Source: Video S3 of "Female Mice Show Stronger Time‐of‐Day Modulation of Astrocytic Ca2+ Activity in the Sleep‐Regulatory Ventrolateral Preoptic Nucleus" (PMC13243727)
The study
The authors record spontaneous calcium activity in astrocytes of the ventrolateral preoptic area (VLPO), a sleep-promoting nucleus of the hypothalamus, in acute brain slices from adult male and female mice killed at two times of day (ZT-2, light phase, and ZT-14, dark phase). They analyse single calcium events and correlations between cells.

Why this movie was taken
It is the representative recording for one of the four groups, a female at ZT-2, early in the light (rest) phase. The file carries no printed label, so the match rests on its listed caption. GFAP-CreERT2::GCaMP6f mice (P50-P60) received tamoxifen so that astrocytes express the calcium sensor GCaMP6f (grey scale, brighter when calcium rises). Single panel, two-photon imaging of a 300 µm coronal slice at 32°C, 40x objective, no stimulation. The methods give 3 images per second for 5 min per region, with median filtering; the file has 439 frames, so its exact frame interval is uncertain. No clock or scale bar is printed.

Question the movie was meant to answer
What spontaneous calcium activity, if any, do VLPO astrocytes show in this condition, where, how often and for how long?

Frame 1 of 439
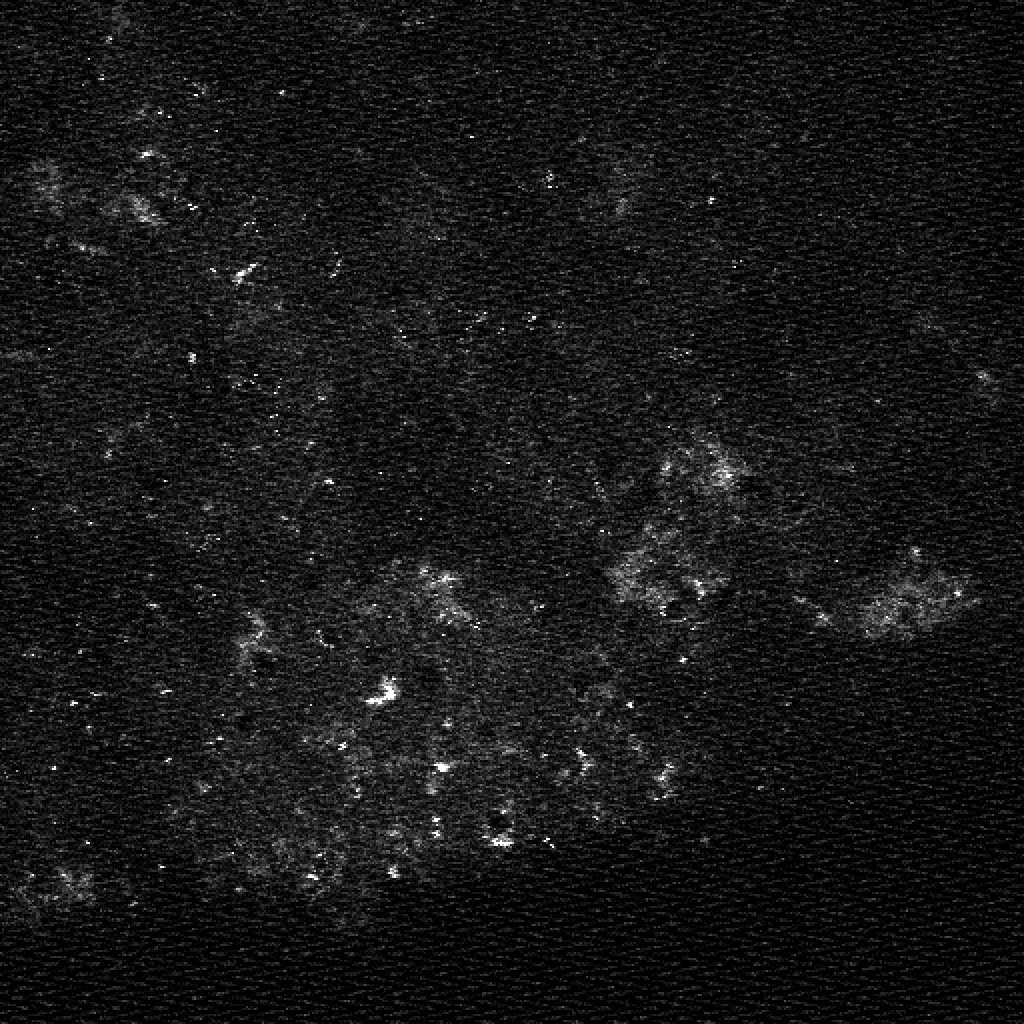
Astrocytes of the VLPO share their tissue with sleep-promoting neurons, and their fine, spongy processes surround those neurons' synapses and contact capillaries. In astrocytes elsewhere, calcium rises when IP3 receptors release it from the endoplasmic reticulum, often downstream of transmitter or neuromodulator receptors, or when it enters across the plasma membrane. These rises can stay within a microdomain of the processes or spread through a whole cell, and gap junctions could help coordinate neighbours. With no stimulus given, the recording asks what the network does by itself early in the rest phase.

At the start, calcium signal is uneven: several cloudy, fine-textured patches, each probably part of one astrocyte's territory, stand out from a dim surround, while the most intense signal is confined to small spots and short stubs, likely somata or thick processes. Some signal borders round dark gaps, probably unlabelled neuronal cell bodies or capillaries cut across. The empty zone beyond the labelled tissue may be the ventral brain surface, which lies close to the VLPO.

GCaMP6f brightness depends on expression as well as calcium, so one frame cannot separate active from strongly labelled cells. The patches could be events already under way; the compact spots could be steady label or autofluorescence. Only change over time will tell.

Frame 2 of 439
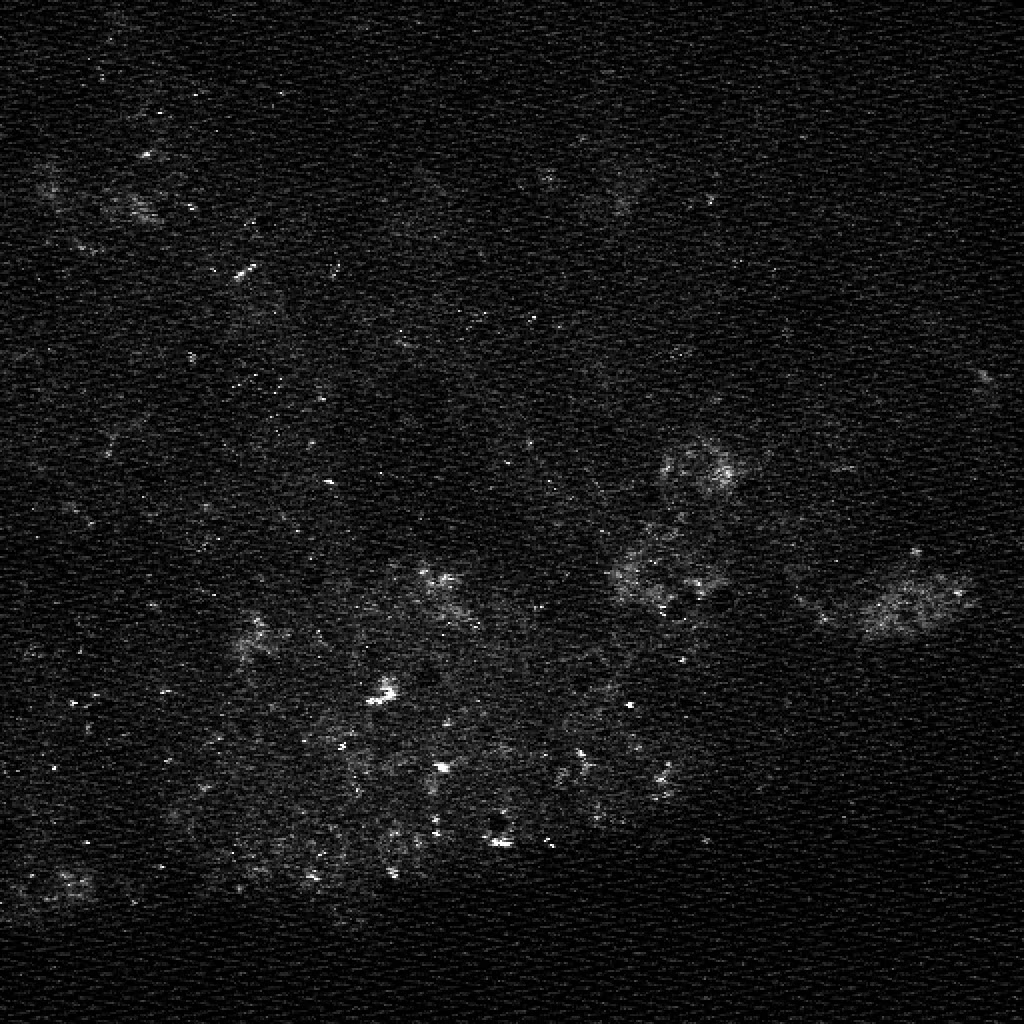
No astrocyte starts or ends a calcium event over this single frame step, probably well under a second if the file keeps roughly the recorded rate and duration. The same cloudy territories and compact spots hold their places and outlines, and the signal does not advance into neighbouring processes. The slight dimming is spread across much of the field rather than belonging to one cell, so it more likely reflects the recording than a coordinated fall in calcium.

Stillness over so short a step says little about whether these cells are active. In astrocytes elsewhere, calcium released from the endoplasmic reticulum typically rises and is pumped back over seconds, and GCaMP6f itself takes a few hundred milliseconds to dim. A patch caught mid-event would therefore look almost the same here as one with steady, high sensor expression, and both readings remain open.

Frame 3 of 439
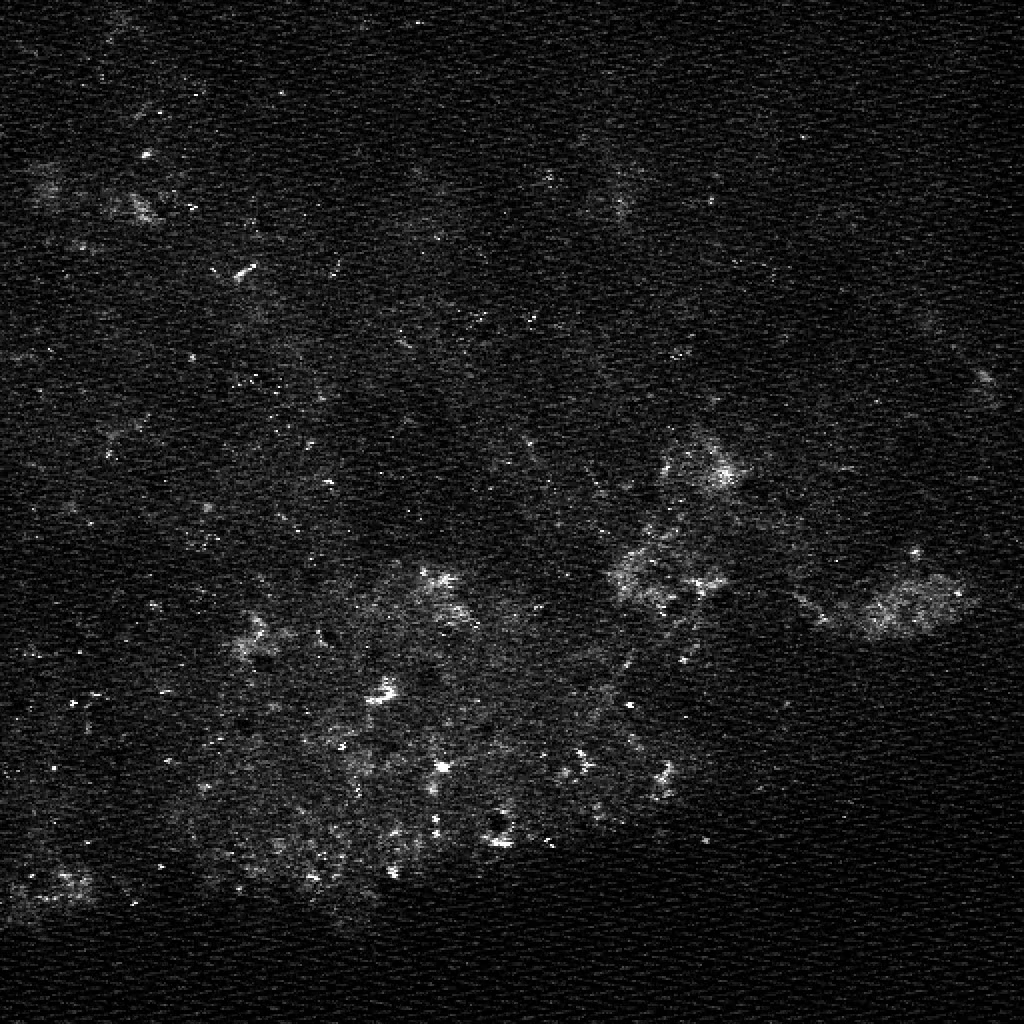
No astrocyte visibly begins or ends a calcium event in this step either. The slight dimming of the last frame has reversed over most of the labelled tissue at once, in cloudy territories, compact spots and the faint background between them. A calcium wave passing through gap junctions or by released ATP would be expected to move from cell to cell, and independent events would light up single territories. A shared rise and fall within two frames, with no front, fits fluctuation in the recording better than astrocyte signalling, which supports the earlier reading of the dimming.

With the signal stronger, fine strands near the oval territory and rims around small dark gaps show more clearly. These are probably astrocyte processes and the borders of unlabelled cell bodies or vessels, already there but harder to see, rather than newly active. Whether the brightest territories hold raised calcium or simply more GCaMP6f is still unresolved.

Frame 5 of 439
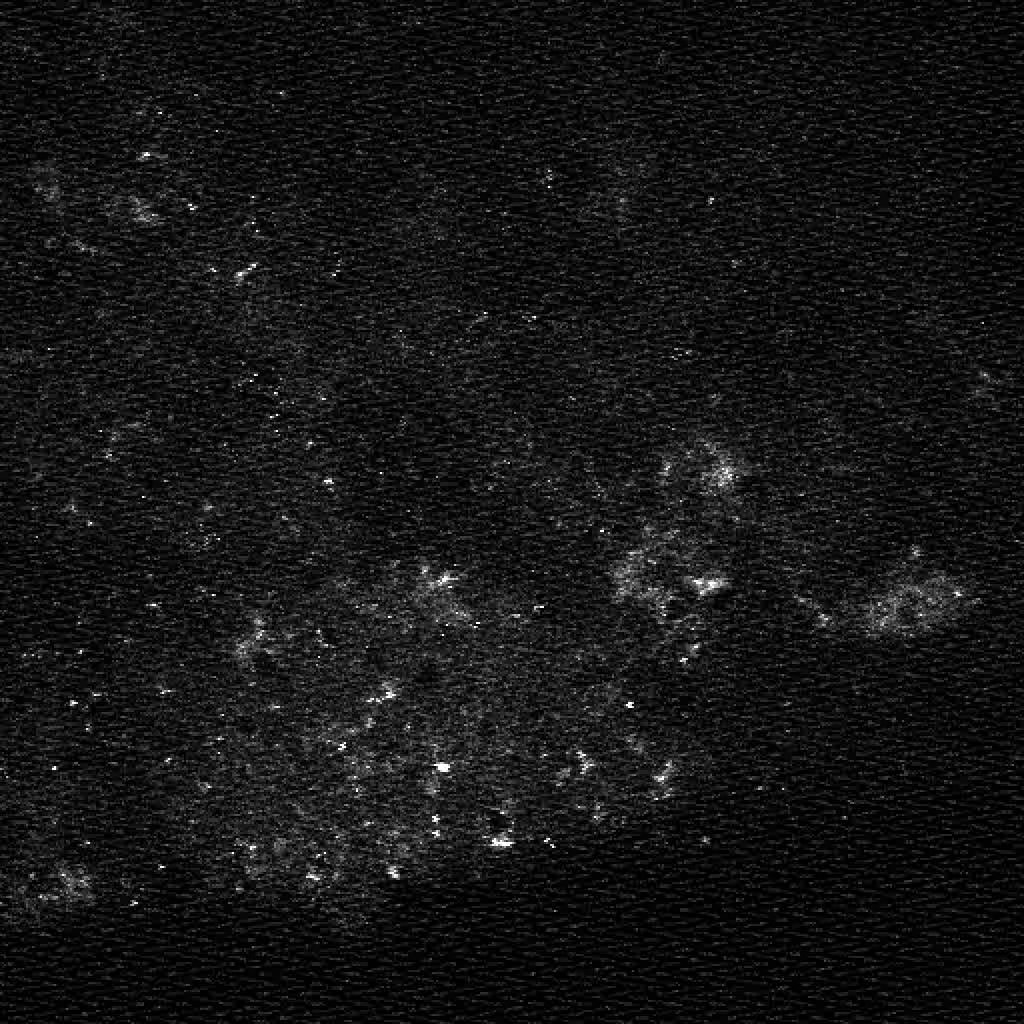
A short, thick stub in the middle of the labelled tissue loses calcium here, while a spot on the ring-shaped territory is probably already in an event. The stub begins to fade while its surroundings are still nearly as strong as before, then ends about 40% below its first level, whereas a compact spot close by is unchanged. Pumps returning calcium to the endoplasmic reticulum or moving it out of the cell could do this in a process or soma. The stub slipping out of focus could do the same, so it is only a candidate for the end of an event. The steady spot suggests constant label or autofluorescence, though a saturated signal could hide small changes.

The spot on the ring-shaped territory ends about 20% stronger than at the start, while the oval territory and the upper cloudy patch are back near their first levels. That local gain fits the start of a separate calcium event better than a shared change.

Most of the tissue dims together in the last step, by a similar fraction in active-looking and steady territories. The whole field, including its grain, was also stronger in the two frames before, so this is more likely the recording or its filtering than focus or coordinated astrocyte signalling. No signal spreads into neighbouring territories.

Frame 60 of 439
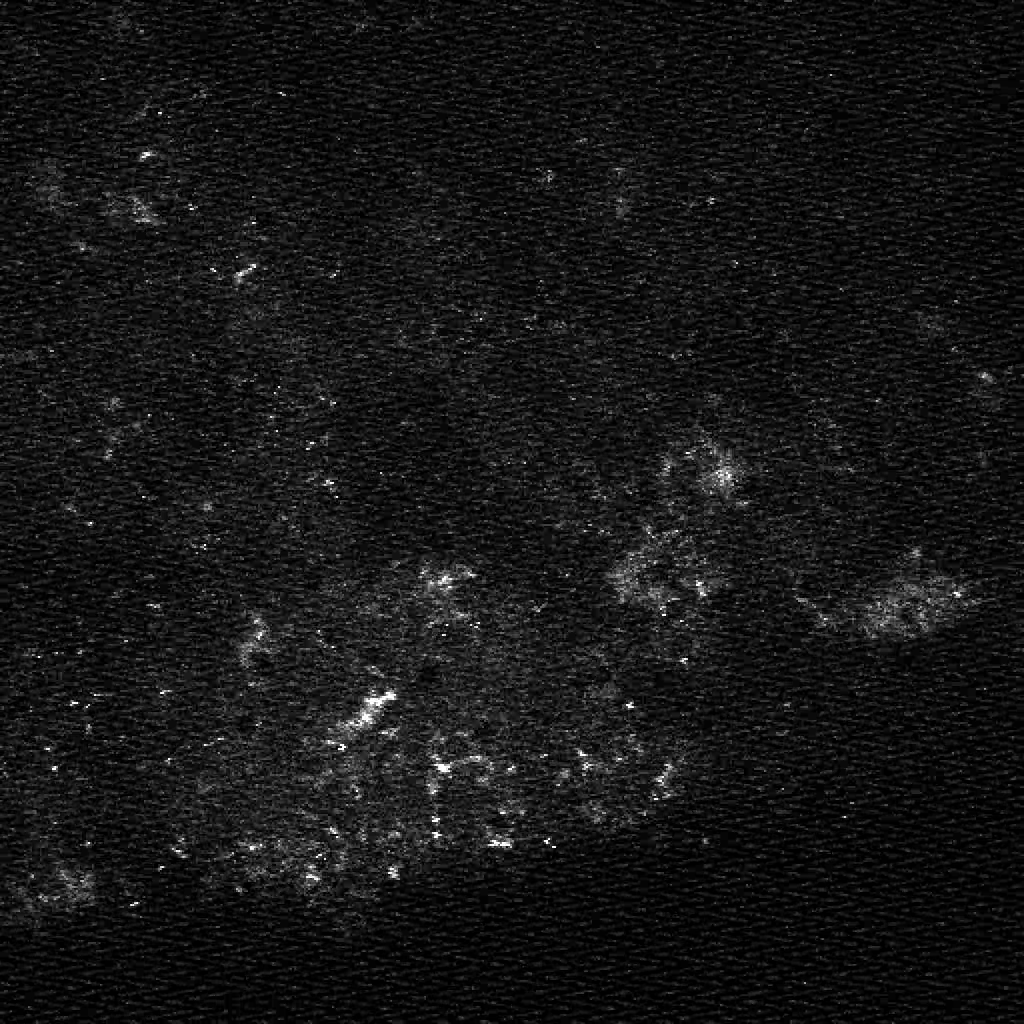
Astrocytes are now producing local calcium events that come and go while most of the network stays quiet. The process in the middle of the labelled tissue, probably the stub that was fading, brightens and lengthens, drops back, then rises again, more strongly and along more of its length. Neighbouring cell-sized territories do not follow. Its return supports the earlier fade as a real fall in calcium rather than loss of focus. Repeated release from the endoplasmic reticulum followed by reuptake could explain this, though calcium entry is not excluded.

At the edge of the ring-shaped territory, one spot goes quiet as an adjacent patch flares; that patch fades, and the first spot later lights up again and fades. These are probably separate microdomains. A thin branch beside the constant compact spot also brightens and stays up.

The interval is roughly 18–40 s, so these events last seconds. The cloudy territories, including the oval one, barely change, favouring steady sensor expression over long events.

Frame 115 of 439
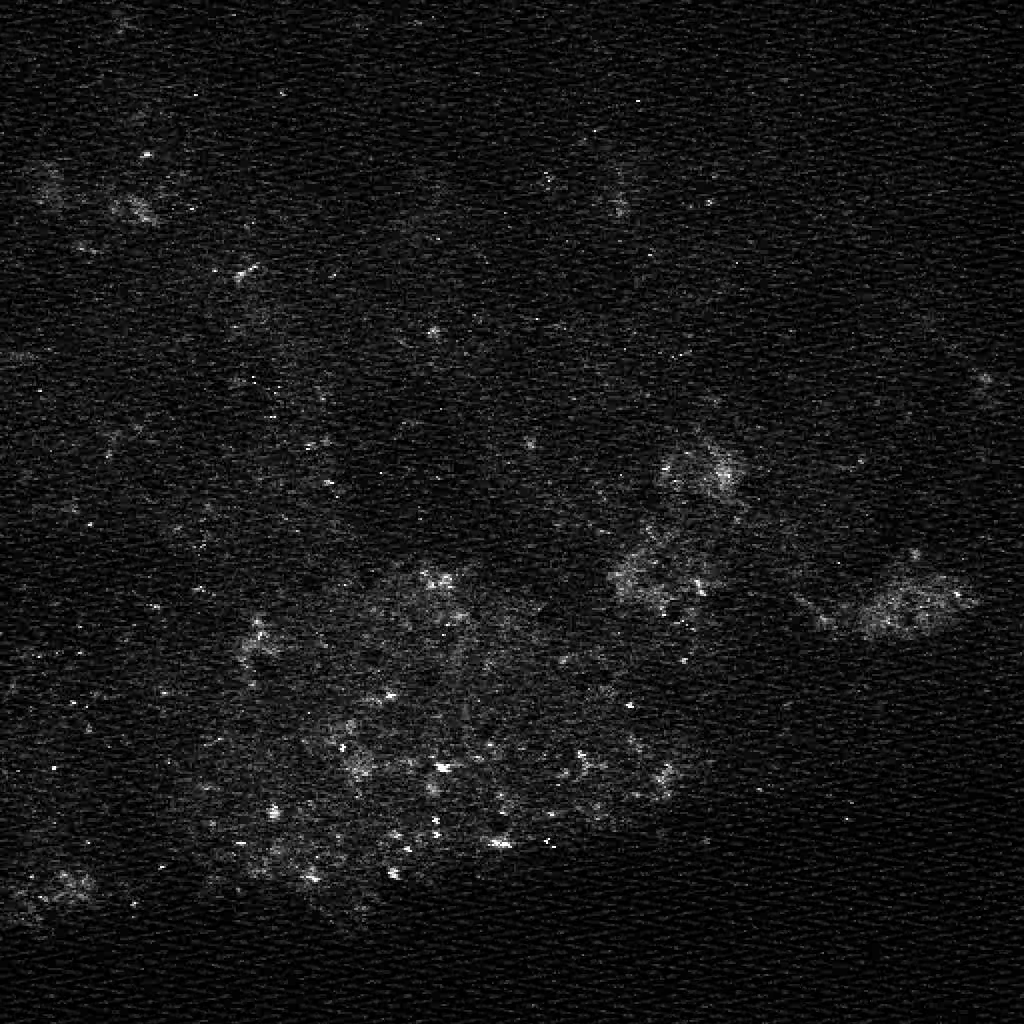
The astrocytes keep producing brief, scattered calcium events in small parts of their processes, with no spread across the network. The middle process loses most of its signal over about 4–11 s, leaving an intense spot at one end. Much later a short stretch beside that spot flares and fades again. The same process can therefore fire along most of its length or only locally, perhaps depending on how much IP3 is present or how far its stores have refilled.

As the first event fades, the spot on the ring-shaped territory and a patch beside it light up together, and so do a curved process around a dark gap near the tissue edge and a short distant process. The patch and the distant process are quiet by the next view, but the ring-shaped territory's spot falls more slowly and gives a weaker second rise before going quiet. The curved process dims, then brightens again, which suggests a repeatedly active site, possibly around a vessel or neuron. The overlap of these sites could be chance; no signal visibly travels between them.

By the end, another compact spot near the tissue edge is active. The oval territory stays nearly constant, again favouring steady sensor expression.

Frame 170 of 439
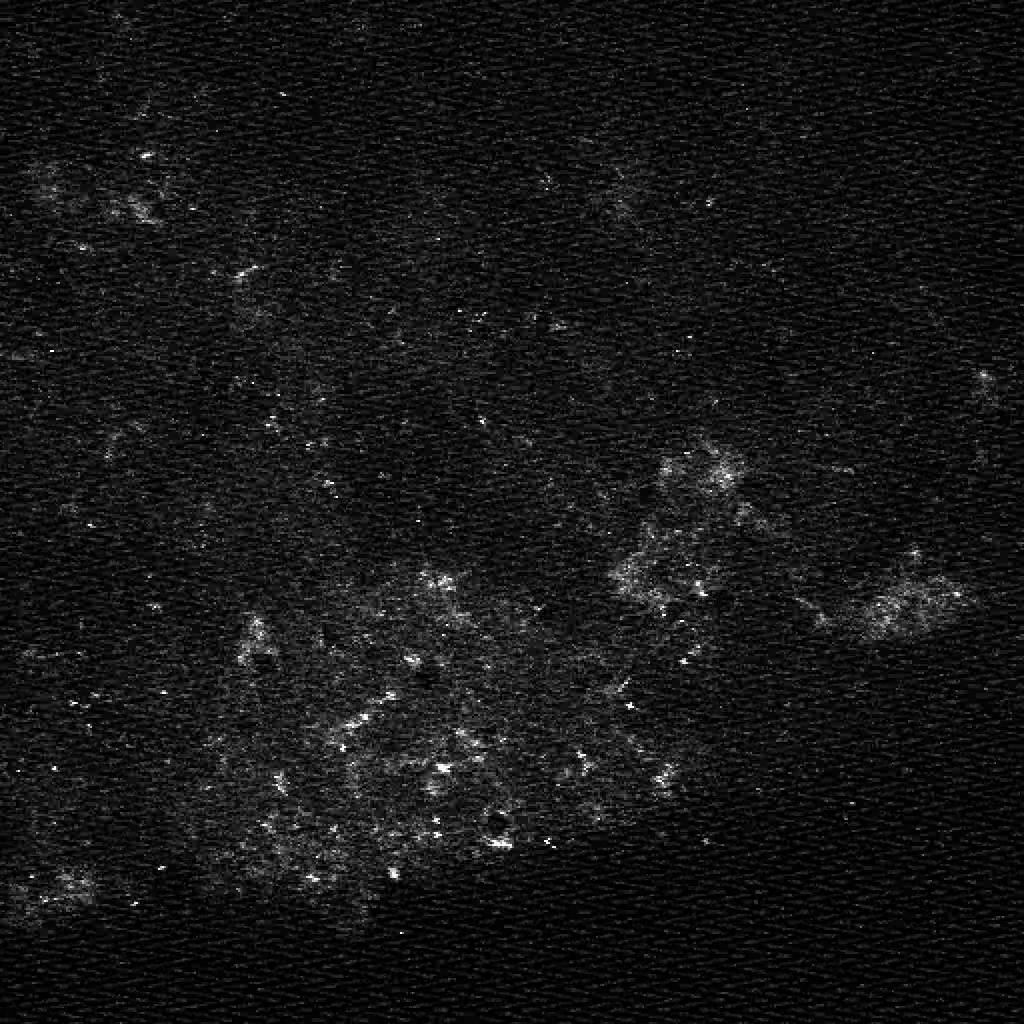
The astrocytes reuse the same few calcium sites rather than recruiting new territories. The middle process flares twice beside its persistent spot, about 3–7 s apart: first along a short stretch, then as a compact patch that falls back to the spot within about 2–4 s. Roughly 5–10 s after that second peak it lights again along a longer stretch leading away from the spot and stays active for at least 8–16 s, though it is dimming by the end. One process thus produces local events and then a longer one, as might happen if IP3 receptors and stores recover enough for release to propagate. Calcium entry remains possible.

The spot on the ring-shaped territory also brightens twice, about 12–25 s apart, close to both phases of the middle process. With only two repeats and nothing travelling between them, this could be chance or shared input. The patch beside that spot flares between these two peaks, on its own schedule.

The compact spot near the tissue edge switches off early, and a site beside the constant spot flares briefly. The oval territory again stays nearly steady. Several dark gaps look sharper at the end, but their borders do not brighten all round, so this alone is not evidence of calcium activity.

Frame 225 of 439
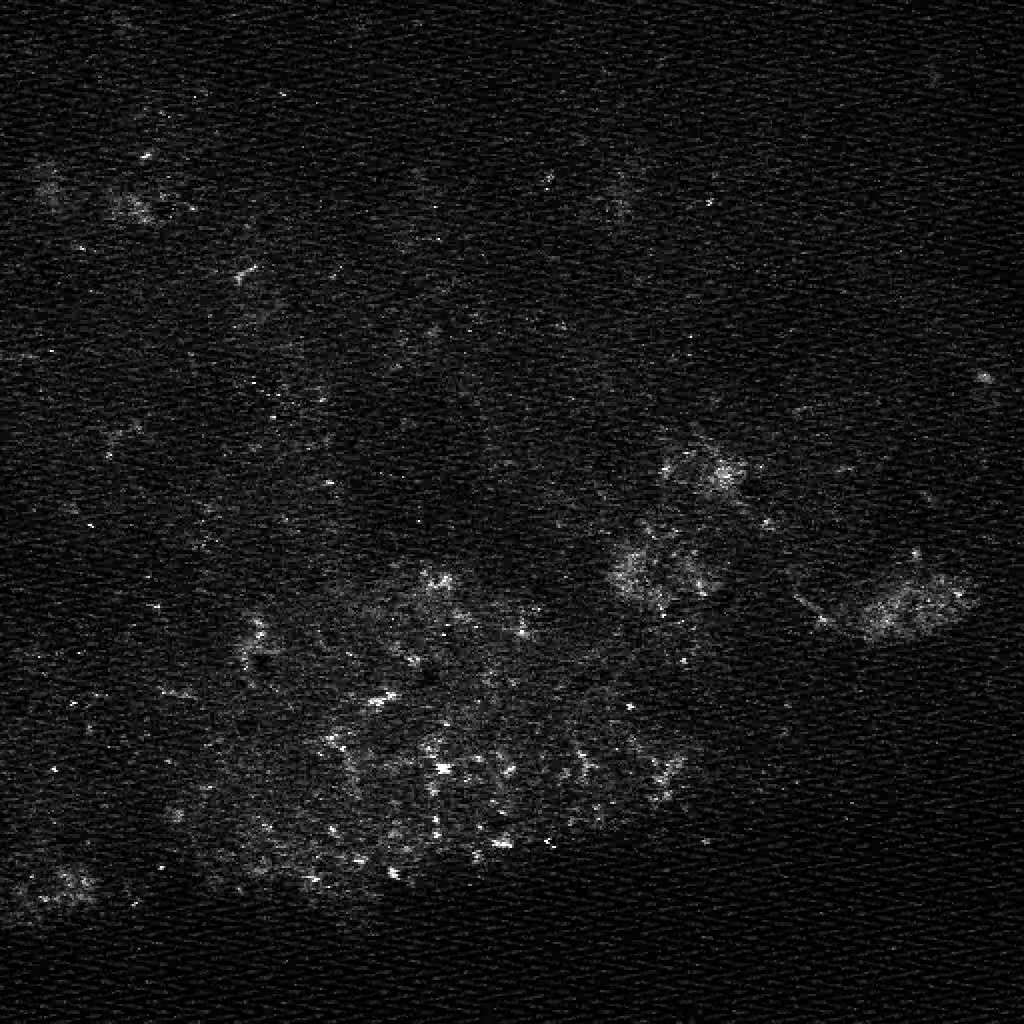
The astrocytes keep firing local calcium events, and each site follows its own timing. The middle process flares near its persistent spot, drops back to a faint strand within about 2–4 s, then brightens again over a short stretch by the spot. That stretch is active at intervals for at least 9–19 s, strongest midway, so here one process gives both a brief and a more sustained event. Continued IP3 production or calcium entry could prolong the second.

The spot on the ring-shaped territory flares twice, about 9–18 s apart, and is quiet at the views on either side. Its first flare peaks about 2–5 s after the middle process's, as that process dims, and its second comes with the sustained event. This weakens my earlier suggestion of input that drives both at once. The patch beside the spot flares strongly just before the spot's second peak, but did not do so before the first.

Small patches around a dark gap between the middle process and the upper cloudy patch light up in turn, then fade. Their positions differ and nothing visibly links them, so they are probably separate microdomains, perhaps around a neuron or vessel. A broader patch beside the constant spot also flares briefly, while the oval territory stays steady.

